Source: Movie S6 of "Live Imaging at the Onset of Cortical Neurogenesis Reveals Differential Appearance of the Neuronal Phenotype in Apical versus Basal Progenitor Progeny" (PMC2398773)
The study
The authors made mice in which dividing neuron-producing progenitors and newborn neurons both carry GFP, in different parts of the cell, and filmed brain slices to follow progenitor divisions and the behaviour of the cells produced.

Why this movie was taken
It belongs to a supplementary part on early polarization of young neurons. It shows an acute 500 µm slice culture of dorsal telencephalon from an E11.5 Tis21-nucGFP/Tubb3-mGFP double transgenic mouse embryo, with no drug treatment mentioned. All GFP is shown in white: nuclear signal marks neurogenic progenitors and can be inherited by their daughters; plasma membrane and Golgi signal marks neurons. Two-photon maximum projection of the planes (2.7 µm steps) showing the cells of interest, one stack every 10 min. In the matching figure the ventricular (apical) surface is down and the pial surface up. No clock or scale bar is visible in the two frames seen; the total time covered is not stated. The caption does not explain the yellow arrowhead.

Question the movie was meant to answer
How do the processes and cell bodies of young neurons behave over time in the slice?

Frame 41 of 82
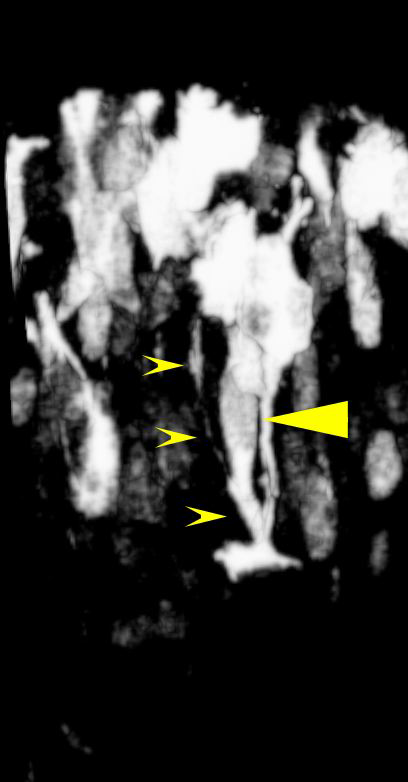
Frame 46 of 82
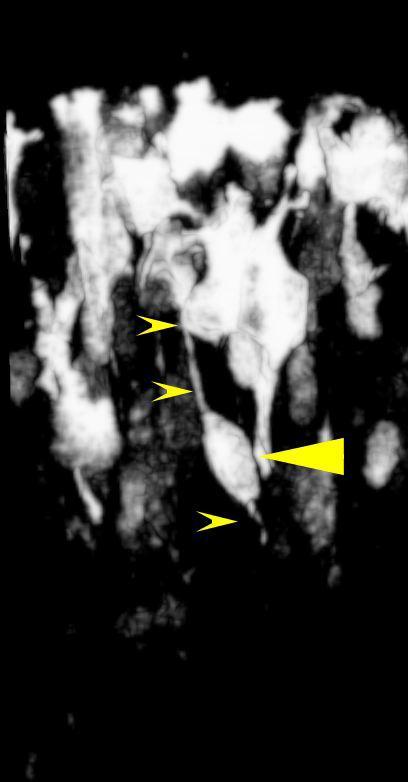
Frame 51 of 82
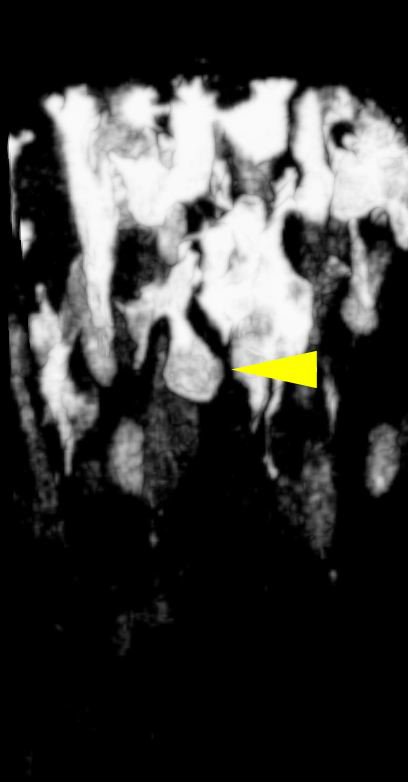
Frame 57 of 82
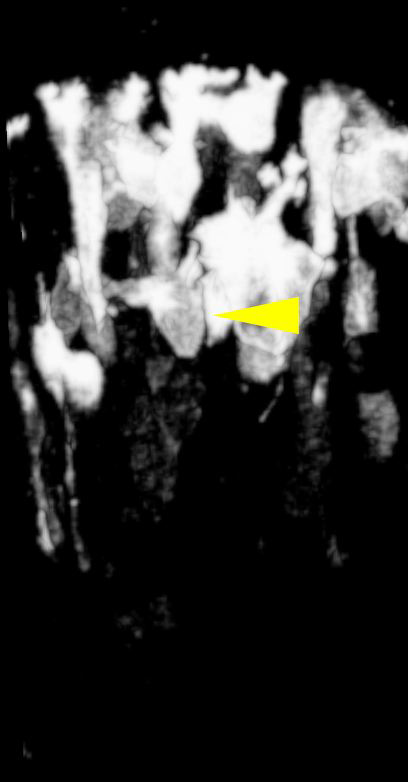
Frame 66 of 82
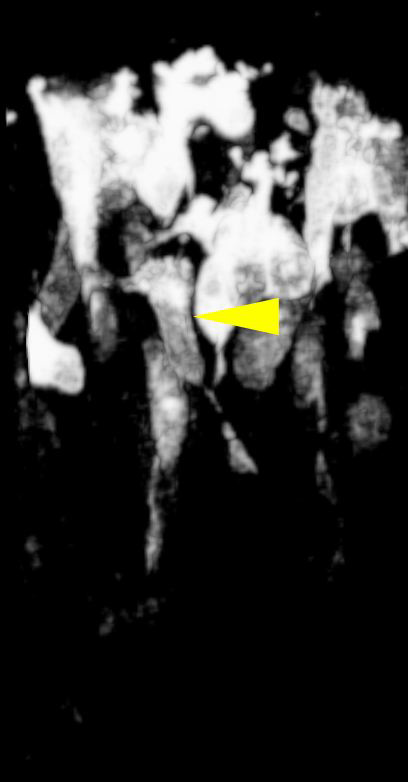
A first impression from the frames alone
One neuron's soma makes two round trips along the radial axis. Frames show the soma entering its apical process and advancing (38-44), returning pialward (46-56), advancing again (63-72) and returning (72-82), while neighbouring neurons mostly keep their places. Known: young cortical neurons are usually described as moving outward, and interkinetic nuclear movement belongs to progenitors. Inference: a very young neuron may keep a progenitor-like nuclear shuttle, or it may sample the wall before choosing an axis. The moving body is dimmer and more evenly filled than the saturated neurons nearby. It may therefore be younger, perhaps with inherited Tis21 nuclear GFP beneath a still weak Tubb3 signal. This is one cell.

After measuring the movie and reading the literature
Young neuron dips twice toward the ventricle
One young cortical neuron sends its cell body toward the inner brain surface and back, a trip the authors already reported, and about an hour later makes a smaller dip that looks larger than it is because another cell overlaps it in the flattened movie.

At the onset of cortical neurogenesis, young neurons sit above a ventricular zone full of progenitor nuclei. Does one marked neuron make two round trips toward the ventricle? In projection, probably yes, in 1 of 1 tracked neuron. Depth could not be tested, and no double trip is clear in 0 of 3 other movies beyond this count.

The first trip is unmistakable. The soma slides into a process that touched the ventricular surface, advancing about 11 um in 30 min, then returns about 16 um over 160 min behind a new basal process. Net slice drift is pialward and has been corrected. This trip is the authors' own example in Fig S4B and the Movie S6 legend.

The second trip starts after a plateau and is smaller than the still frames suggest. The arrowhead advances about 7 um and returns about 6 um; local drift correction gives nearly the same. Reading the soma outline by eye gives about 6 um out and 5 um back, with a neck forming behind it. Against this, during frames 63-75 a second bright body lies directly apical to the soma, and it defeated automatic tracking of the soma's lower pole. A gap separates the two at frames 74-75; the body leaves at frame 76, when a round mitotic-looking nucleus appears nearer the ventricle. I infer a progenitor descending to divide, though its drop in brightness leaves identity uncertain. Much of the apparent second advance is this neighbour. The published figure ends earlier and the legends do not mention the second dip; Text S1 could not be opened.

The best explanation, inferred, is ordinary direction-changing migration along transient neurites. The paper counted 58 neurites growing in the VZ, mostly with migrating somata, and noted occasional reversals. Movie S5 shows a neuron going about 108 px apically and about 150 px basally. The progenitor-like shuttle is untested: one colour, a projection, no centrosome or cell-cycle marker. Its quick-out, slow-back signature is clear in trip 1 but weak in trip 2, where most of the return takes 70 min. The cell dims more than the frame, but not in a way that dates it.

In print, multipolar cortical neurons move up and down with frequent reversals, and about 3% of photoreceptor nuclei make more than one full apical oscillation. What is left as new is one small second dip in one E11.5 neuron. Three-dimensional tracking of many cells, with separate nuclear and membrane colours, would settle whether it is regular.

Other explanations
1. Trip 2 is wholly a projection illusion from the second body. FOR: it is separate at f74-75 and gone from its place at f76. AGAINST: the marked soma's own outline moves about 50 px by eye. About 0.2 as the whole story; it clearly contributes to the reader's impression.
2. Passive displacement by crowding. FOR: timing overlaps; the soma's return coincides with the body's departure at f75-76. AGAINST: the body lies apical to the soma and would not push it apically. Untested; about 0.15.
3. Progenitor-like nuclear shuttle in a neuron. FOR: faster out than back (trip 1, 92 px in 30 min versus 136 in 160; trip 2, 59 in 60 versus 49 in 130). AGAINST: most of the trip-2 return, 44 px, takes only 70 min (f69-76), so its asymmetry is weak; the cell has several growth-cone-bearing processes and retracts its apical neurite after trip 1. No centrosome, motor or cell-cycle marker; one colour cannot separate inherited Tis21 from Tubb3 signal. About 0.1.
4. Slice drift or tilt. Net drift is pialward, and local and whole-frame corrections agree, so drift does not make the advances. Tilt untested; under 0.1.
5. Identity swap near f49-51. AGAINST: soma, basal process and author arrow are continuous. About 0.05.
The rivals overlap, so the figures need not sum to one.

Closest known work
Nearest for this cell: PMC2398773 (source; passages and Fig S4 opened). Same cell, trip 1 reported, direction changes noted. Left as new: one smaller second dip of the same cell.
Nearest for the behaviour: PMC8356022 (passages opened). Postmitotic mouse photoreceptor nuclei make repeated fast apical, slower basal trips; about 3% (11 of 394) made more than one full oscillation in 12 h; described as new for postmitotic neurons. Same: repeated apical trips in a postmitotic neuron. Differs: retina, dynein tested, many cells.
PMC4231986 (review; passages opened): multipolar cortical neurons change direction often, moving sideways, up and down toward the VZ. Differs: intermediate zone, later stage; here E11.5, soma entering the VZ.
PMC4529032 (not opened; search opening only): phased migration of retinal inhibitory neurons.
PMC2791877 (not opened; search opening only): interkinetic migration in retinal progenitors.
Noctor 2004: recalled as describing retrograde movement to the ventricle; seen only as a citation.

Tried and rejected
Automatic lower-pole tracking of the soma failed at f64-72 because the second body overlaps; centres were read by eye. First drift script failed on a library argument, replaced by brute-force correlation. Intensity as an age marker is not usable: the cell dims more than the whole frame (74% versus 22%), but in a fixed box and without depth or bleaching control. Slice drift rejected as cause of the advances. Double trips sought in S1, S3, S5: none clear. Text S1 unavailable. Searches found no E11-E12 cortical neuron with two radial round trips; they cover titles and abstracts only.

